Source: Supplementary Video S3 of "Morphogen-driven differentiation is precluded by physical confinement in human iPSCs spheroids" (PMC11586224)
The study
The authors grow 3D spheroids from human induced pluripotent stem cells (line Hoik_1) and ask how biochemical cues and physical confinement each affect spheroid shape and germ layer differentiation.

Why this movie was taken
It is one of four movies of free-floating spheroids, one per medium (E8, KSR BMP4, E8 BMP4, KSR). This one should be E8, a self-renewal medium, with 50 ng/mL BMP4, a control condition. Single cells (750 per well) were left 48 h in low-attachment V-bottom wells to form a spheroid, then the medium was changed. ROCK inhibitor was present. Single-panel brightfield, no fluorescent marker, 10x objective. The methods give one image per hour for 4 days (96 h); the file has 95 frames. No clock or scale bar is visible in the first and last frames.

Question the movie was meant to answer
How do the size and outline of a free-floating spheroid behave over time in this medium?

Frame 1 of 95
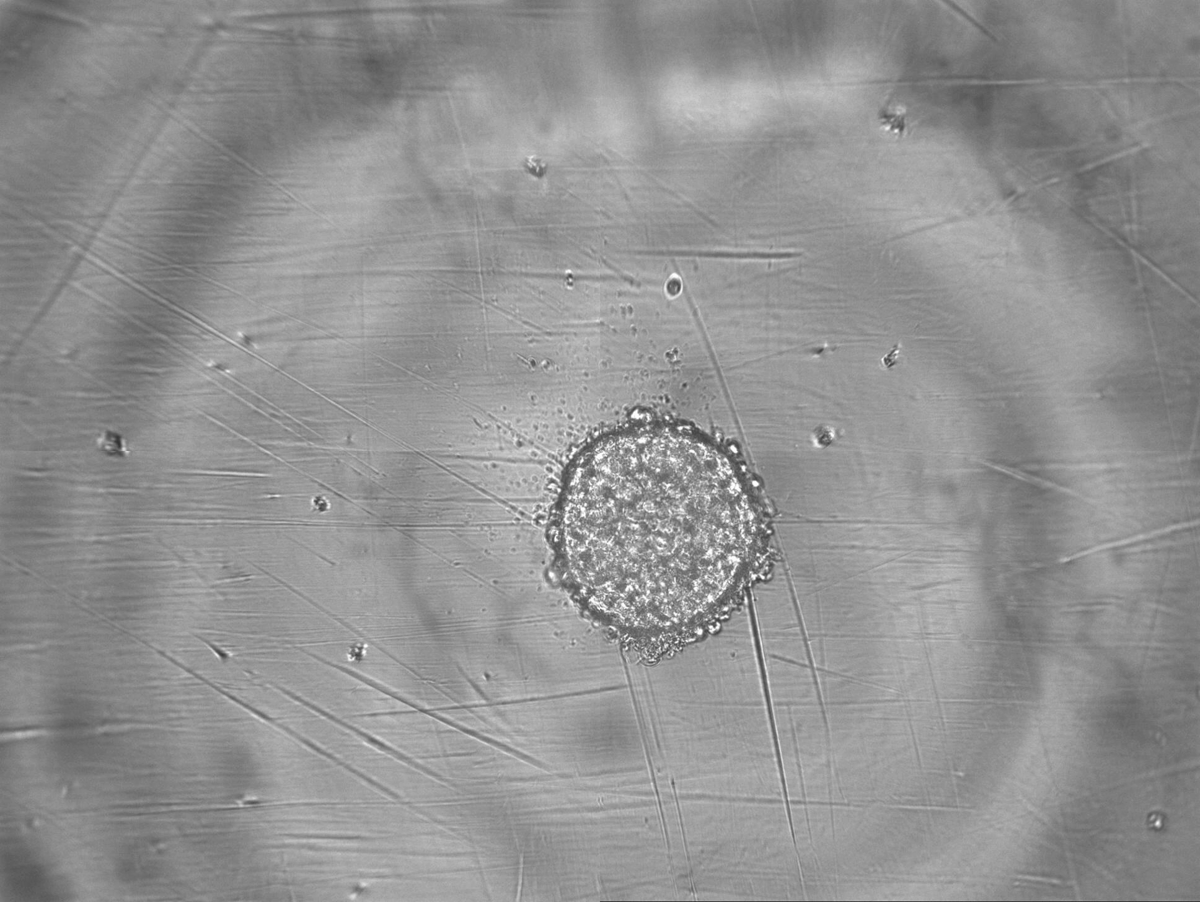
The human iPSCs have already pulled themselves into one compact spheroid, as expected after 48 h in a low-attachment V-bottom well, where gravity gathers the cells and E-cadherin contacts normally hold them together. Cortical actomyosin usually tightens such contacts, but ROCK inhibitor weakens it: in other hiPSC aggregates kept in the inhibitor, phosphorylated myosin was no longer detected inside them, yet they stayed large and spherical [PMC9687832]. Adhesion may therefore matter more than contractility here. The body is nearly round, with a continuous dark rim where the curved edge refracts light, and individual cell borders can no longer be picked out, all signs of close packing.

The margin is less tidy: small rounded cells or blebs stud the surface, granular debris lies beside it, and a few isolated bodies are scattered across the well. These are probably dying, extruded or never-incorporated cells; ROCK inhibitor limits dissociation-induced death but does not abolish it, and brightfield cannot separate these possibilities.

If the medium match is right, the cells now receive conflicting instructions. In E8, FGF2 and TGF-β signalling with insulin supports pluripotency and proliferation, whereas BMP4 acts through SMAD1/5/8 and, in other human pluripotent cultures, drives exit toward extraembryonic-like fates, or toward mesoderm when FGF2 is also present [PMC3429771]. With no wall confining it, the spheroid's size will reflect division against cell loss as well as compaction or swelling, and its outline will reflect cohesion, surface tension and any uneven growth. Fate itself is unmarked here.

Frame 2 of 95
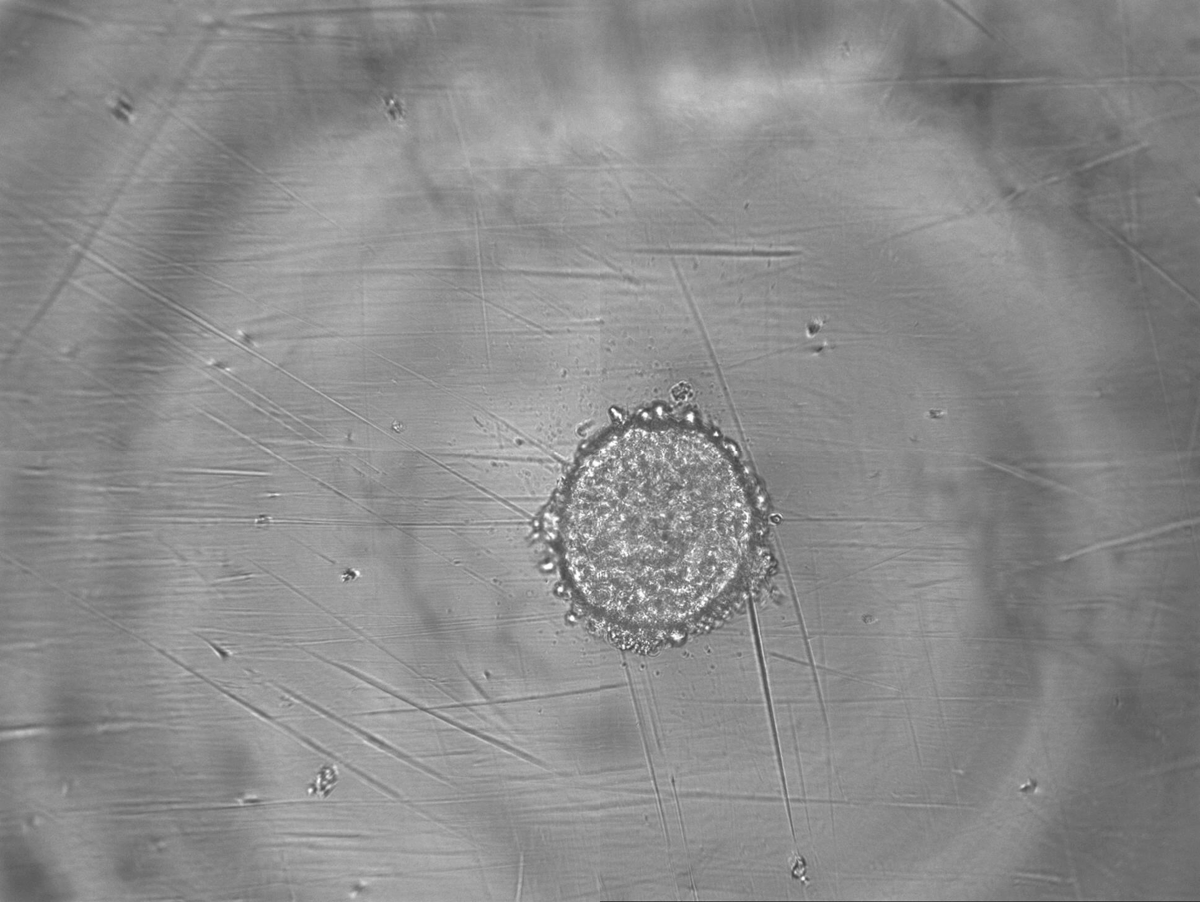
The spheroid holds its size and round outline over this first hour, while its outermost cells stay loosely attached and rearrange. The compact body and its dark rim match the previous frame within what can be judged by eye. That is expected: human pluripotent cells usually divide about once a day, so one hour of growth would widen a sphere by only a percent or two. A SMAD-driven change of fate would also normally take many hours to alter tissue shape.

The margin is livelier. Rounded cells or blebs now stand out more separately around much of the rim, probably because they are weakly bound to the cohesive core and are being shed or are dying, although small rotations of the spheroid could also re-present them. The isolated bodies have almost all changed place and the nearby granular debris has thinned, so this material is unattached and probably carried by fluid movement, rather than migrating or being cleared by cells.

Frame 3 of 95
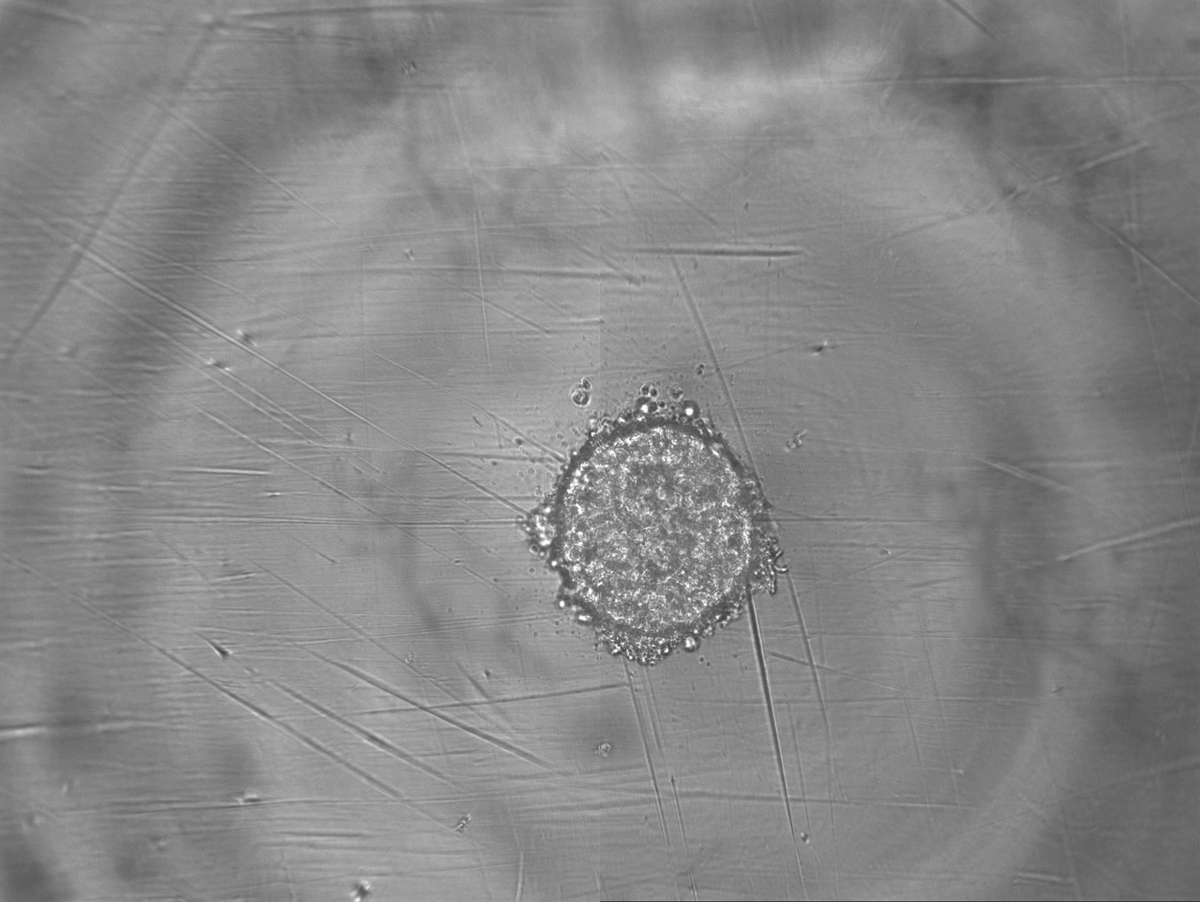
The spheroid's core stays compact and nearly round while its surface layer keeps loosening. Any change in overall size is within a few percent, too small to call growth. At the top, the row of rounded bodies has given way to a looser fringe of vesicle-like bodies, some apparently separated from the rim, and the upper right flank carries fewer of them. On the lower right, the ragged material now projects as short, finger-like strands, which could be strings of dying cells, blebs or debris rather than motile protrusions.

The granular cap underneath and the clump on the left flank remain in nearly the same places, so large in-plane rotation is unlikely to explain this turnover. Local detachment, blebbing and redistribution of loose material are more plausible, probably because these outer cells have weak cadherin contacts or are dying. Brightfield shows no membrane integrity or caspase activity, and nothing here can be attributed specifically to BMP4.

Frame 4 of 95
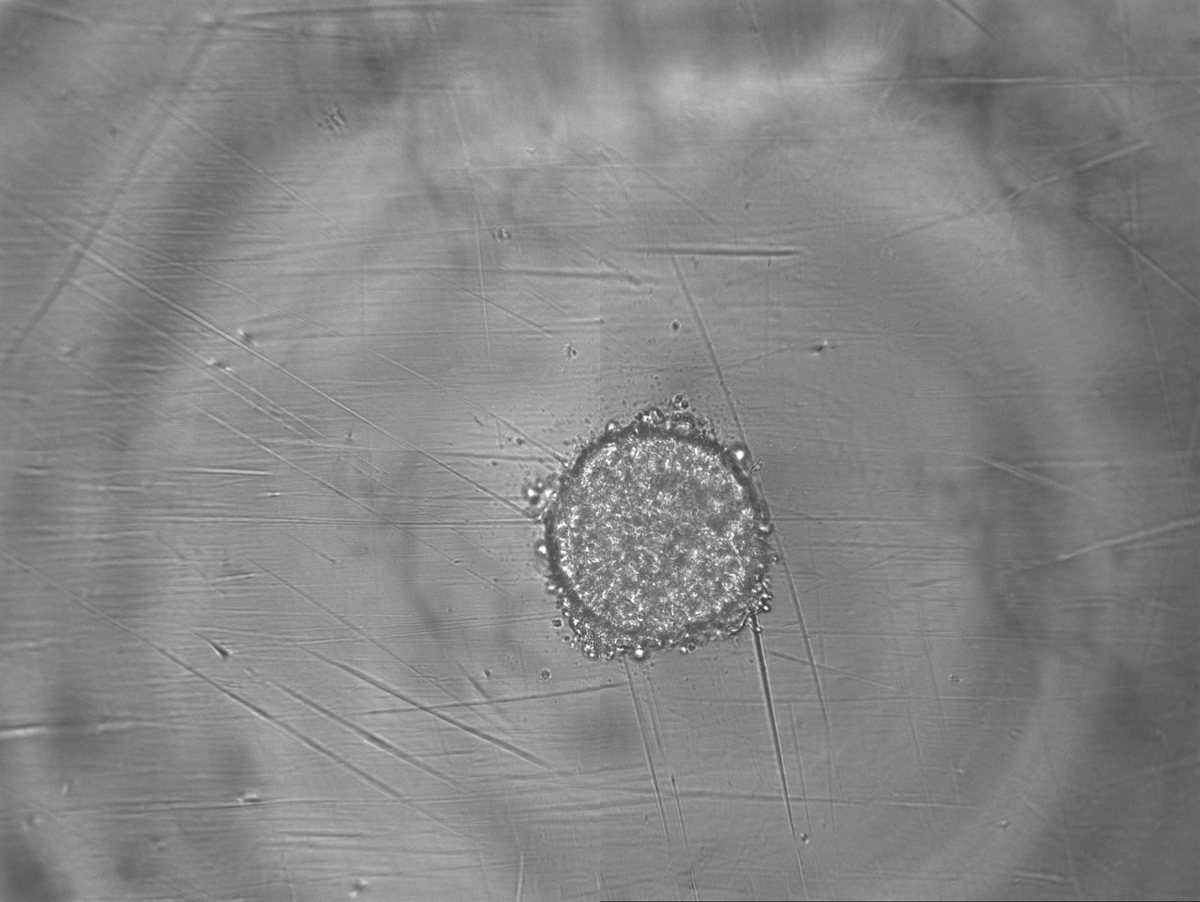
The spheroid turns as a whole within its well while staying cohesive. Several surface landmarks shift the same way around the rim, by roughly 20-30 degrees clockwise: the granular cap underneath moves to the lower left, the left-flank clump rises, the finger-like material at the lower right slides downward, and a bright rounded body near the top has probably moved to the upper right flank. Such a coordinated shift argues against independent migration of surface cells. The turn is probably passive, from fluid movement or handling of an unanchored sphere, since the isolated bodies are also displaced, but hourly frames cannot exclude a cell-driven contribution.

The body looks a little wider but no taller, so turning a slightly elongated spheroid, or tilting it, explains this better than an hour of proliferation. Some surface turnover in earlier notes may therefore also reflect rotation, although the top fringe has again changed its makeup, consistent with continued loosening or loss of weakly held cells.

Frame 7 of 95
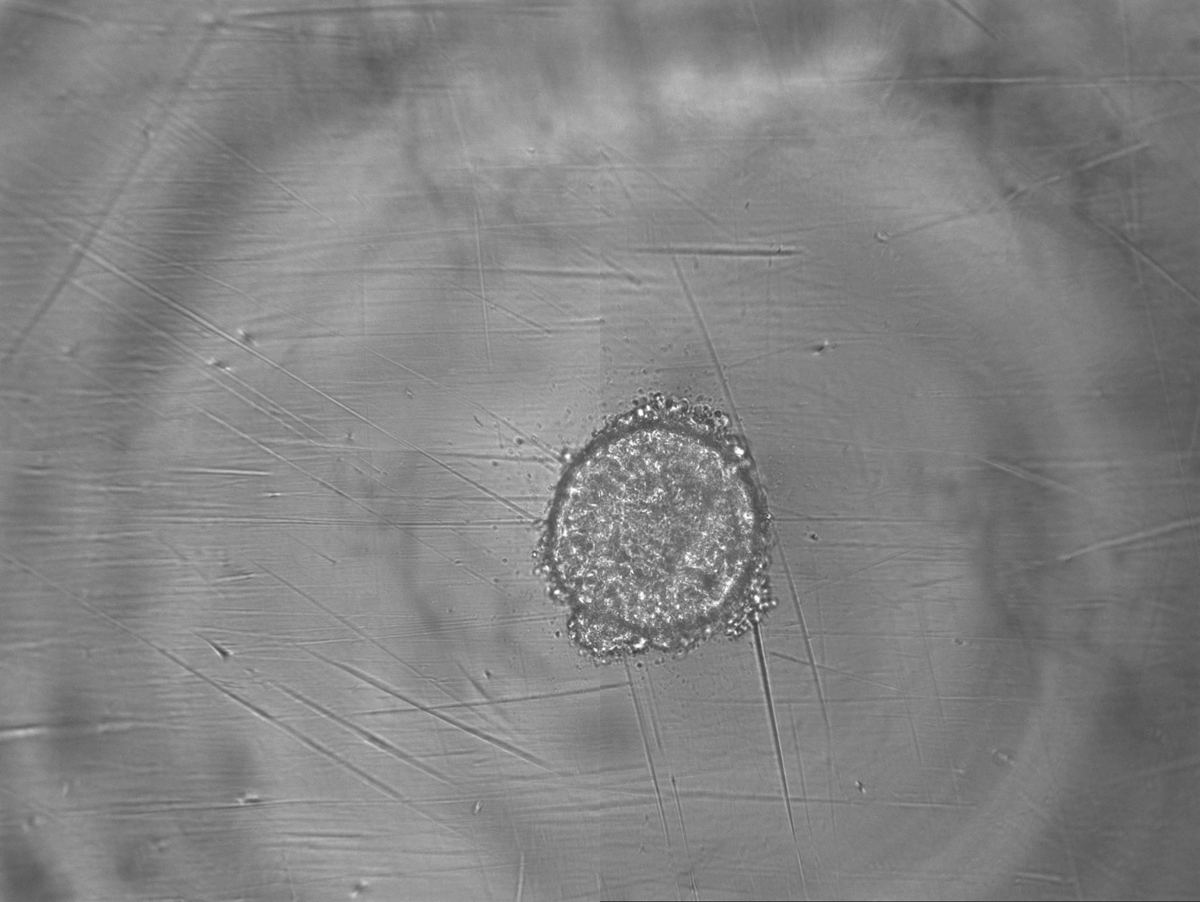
The spheroid keeps its compact core at about the same size over these three hours, while loosely held material collects at a few places on its surface. The granular cap at the lower left, first an even coating, becomes a distinct low lobe, with a notch on its outer side and the core's dark rim running behind it. Vesicle-like bodies also pile into a thicker crown at the top, whereas the left-flank clump shrinks and then disappears, probably by detaching or moving out of view.

The bright body on the upper right flank stays nearly in place, so the turn seen earlier has not continued and in-plane rotation cannot explain these local changes, though tilting could add to them. The lobe's coarse, granular texture fits poorly cohesive or dying cells excluded from the core better than organized outgrowth, but brightfield cannot settle this. Net growth is still not apparent, so any proliferation is too small to see or is offset by compaction and cell loss.

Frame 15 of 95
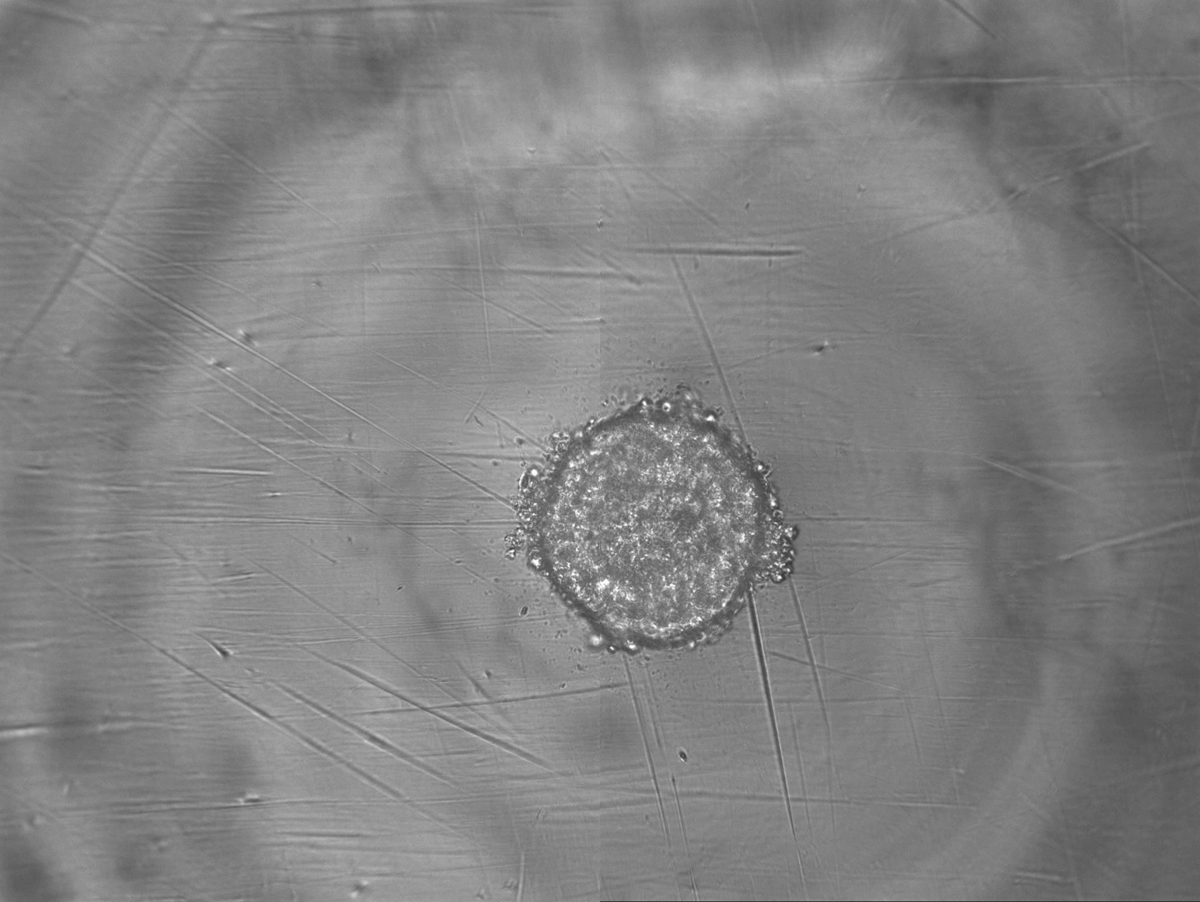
The spheroid turns as a whole through roughly 100 degrees and begins to grow measurably. From frame 8 onward the core's texture and its surface landmarks all travel counterclockwise together. The lower-left lobe passes underneath and ends on the right flank, while the crown of vesicle-like bodies that sat on top is carried to the left flank. The bodies now on both flanks are therefore largely old material carried round, not fresh shedding, and the loose coat is attached well enough to turn with the core. The turn is probably passive, an unanchored sphere rolled by fluid movement or settling, although hourly frames cannot exclude a cell-driven contribution.

The dark-rimmed core is about 7% wider in mean diameter than eight hours ago, with a gradual gain through most frames. For a sphere that is nearly a quarter more volume, close to what cells dividing about once a day would add, so proliferation probably now outpaces cell loss. Swelling, flattening or looser packing could contribute, since brightfield shows no divisions.

A small pointed bulge of the rim appears on the left at frame 12, is carried to the underside by frame 14 and then subsides, leaving a slightly angular outline. Because it turns with the body it is probably a real surface irregularity that cohesion then smoothed, and no bud has formed.

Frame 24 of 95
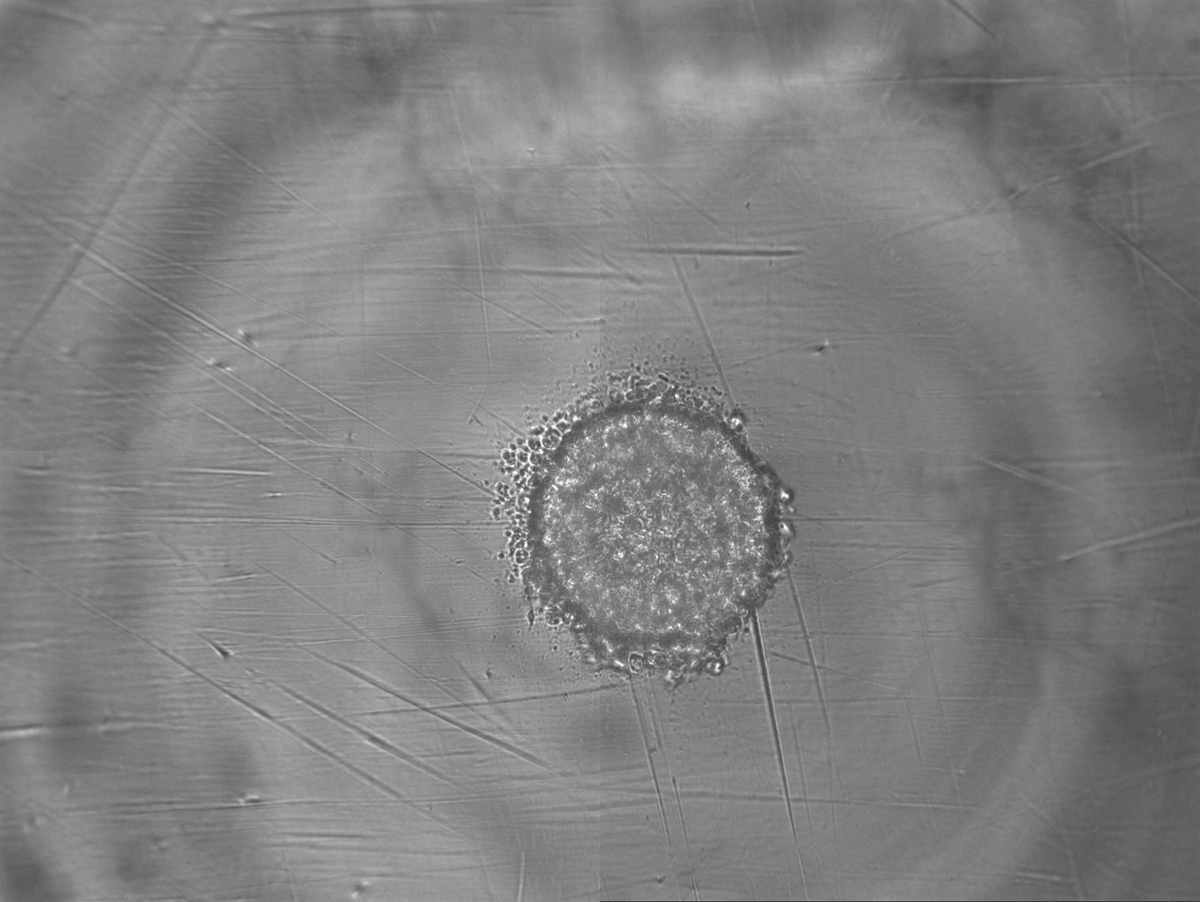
The spheroid adds a new shell of loose bodies on a surface that had been fairly bare, while its cohesive core keeps growing a little more slowly. The counterclockwise turn continues for a further 45-60 degrees until about frame 18, carrying the former top crown underneath as the lower cluster. From about frame 19, small vesicle-like bodies collect afresh along the top, then spread down the left flank, and by now form a shell several bodies deep, with finer particles scattered beyond it. After frame 21 the core turns back slightly and the lower cluster moves with it, from the lower right to underneath. The new shell spreads the opposite way, so rotation cannot explain it; new shedding, or settling of debris from the well, is needed.

The bodies sit loosely outside the core's unbroken dark rim, which fits extruded or dying cells and blebs better than organized outgrowth. In another hiPSC line, single cells were reported to be extruded and to die throughout aggregate growth [PMC9687832]. BMP4-driven loss of pluripotency could contribute, but this movie alone cannot show that.

The core's mean diameter rises by about 6%, or nearly a fifth in volume; unopposed daily division would give about 9% and 30%. Cell loss or compaction therefore probably offsets somewhat more of the proliferation than before. Its outline is rounder again, consistent with cohesion and surface tension smoothing the mass.

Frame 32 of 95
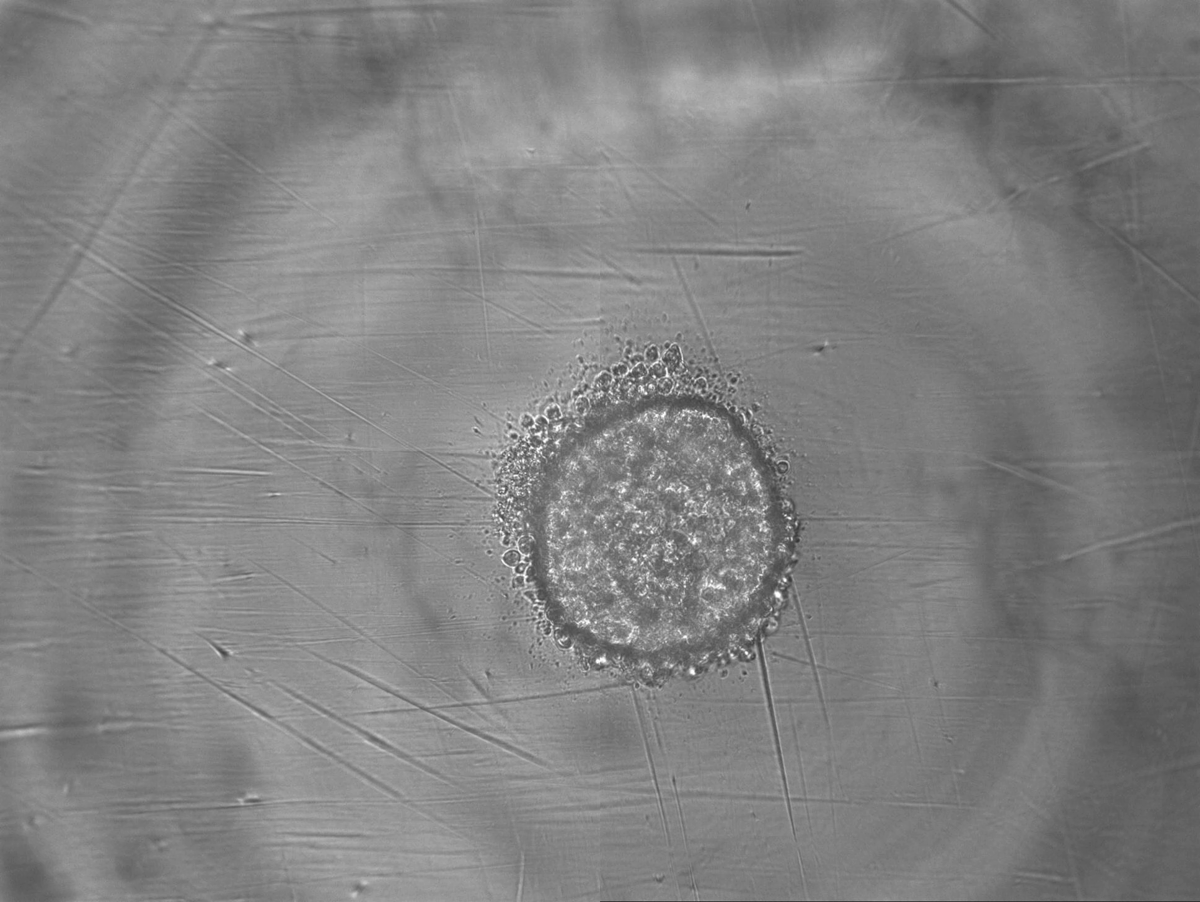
The spheroid keeps growing as a cohesive body and becomes slightly elongated, while loose cells and blebs build up into a thicker shell along its top and upper left. The core is only 1-2% wider but 8-10% taller than eight hours ago, a gain of 4-5% in mean diameter against about 8% for unopposed daily division. It rocks by roughly 20 degrees one way and back in the last two hours and is more angular meanwhile, so some of the added height could be tilt or temporary deformation. Proliferation probably still exceeds loss.

The shell thins on the left early on, then rebuilds with larger, vesicle-like bodies, some standing well clear of the core. This fits continued extrusion and swelling of dying cells, though fluid movement may also gather debris here. On the right flank a small pointed clump emerges, projects for a few hours and then almost disappears, so it was probably loose material turning into profile or detaching, not a bud. The core's dark rim now looks broader and smoother, which could mean a more compact outer layer, but focus or curvature could do the same.

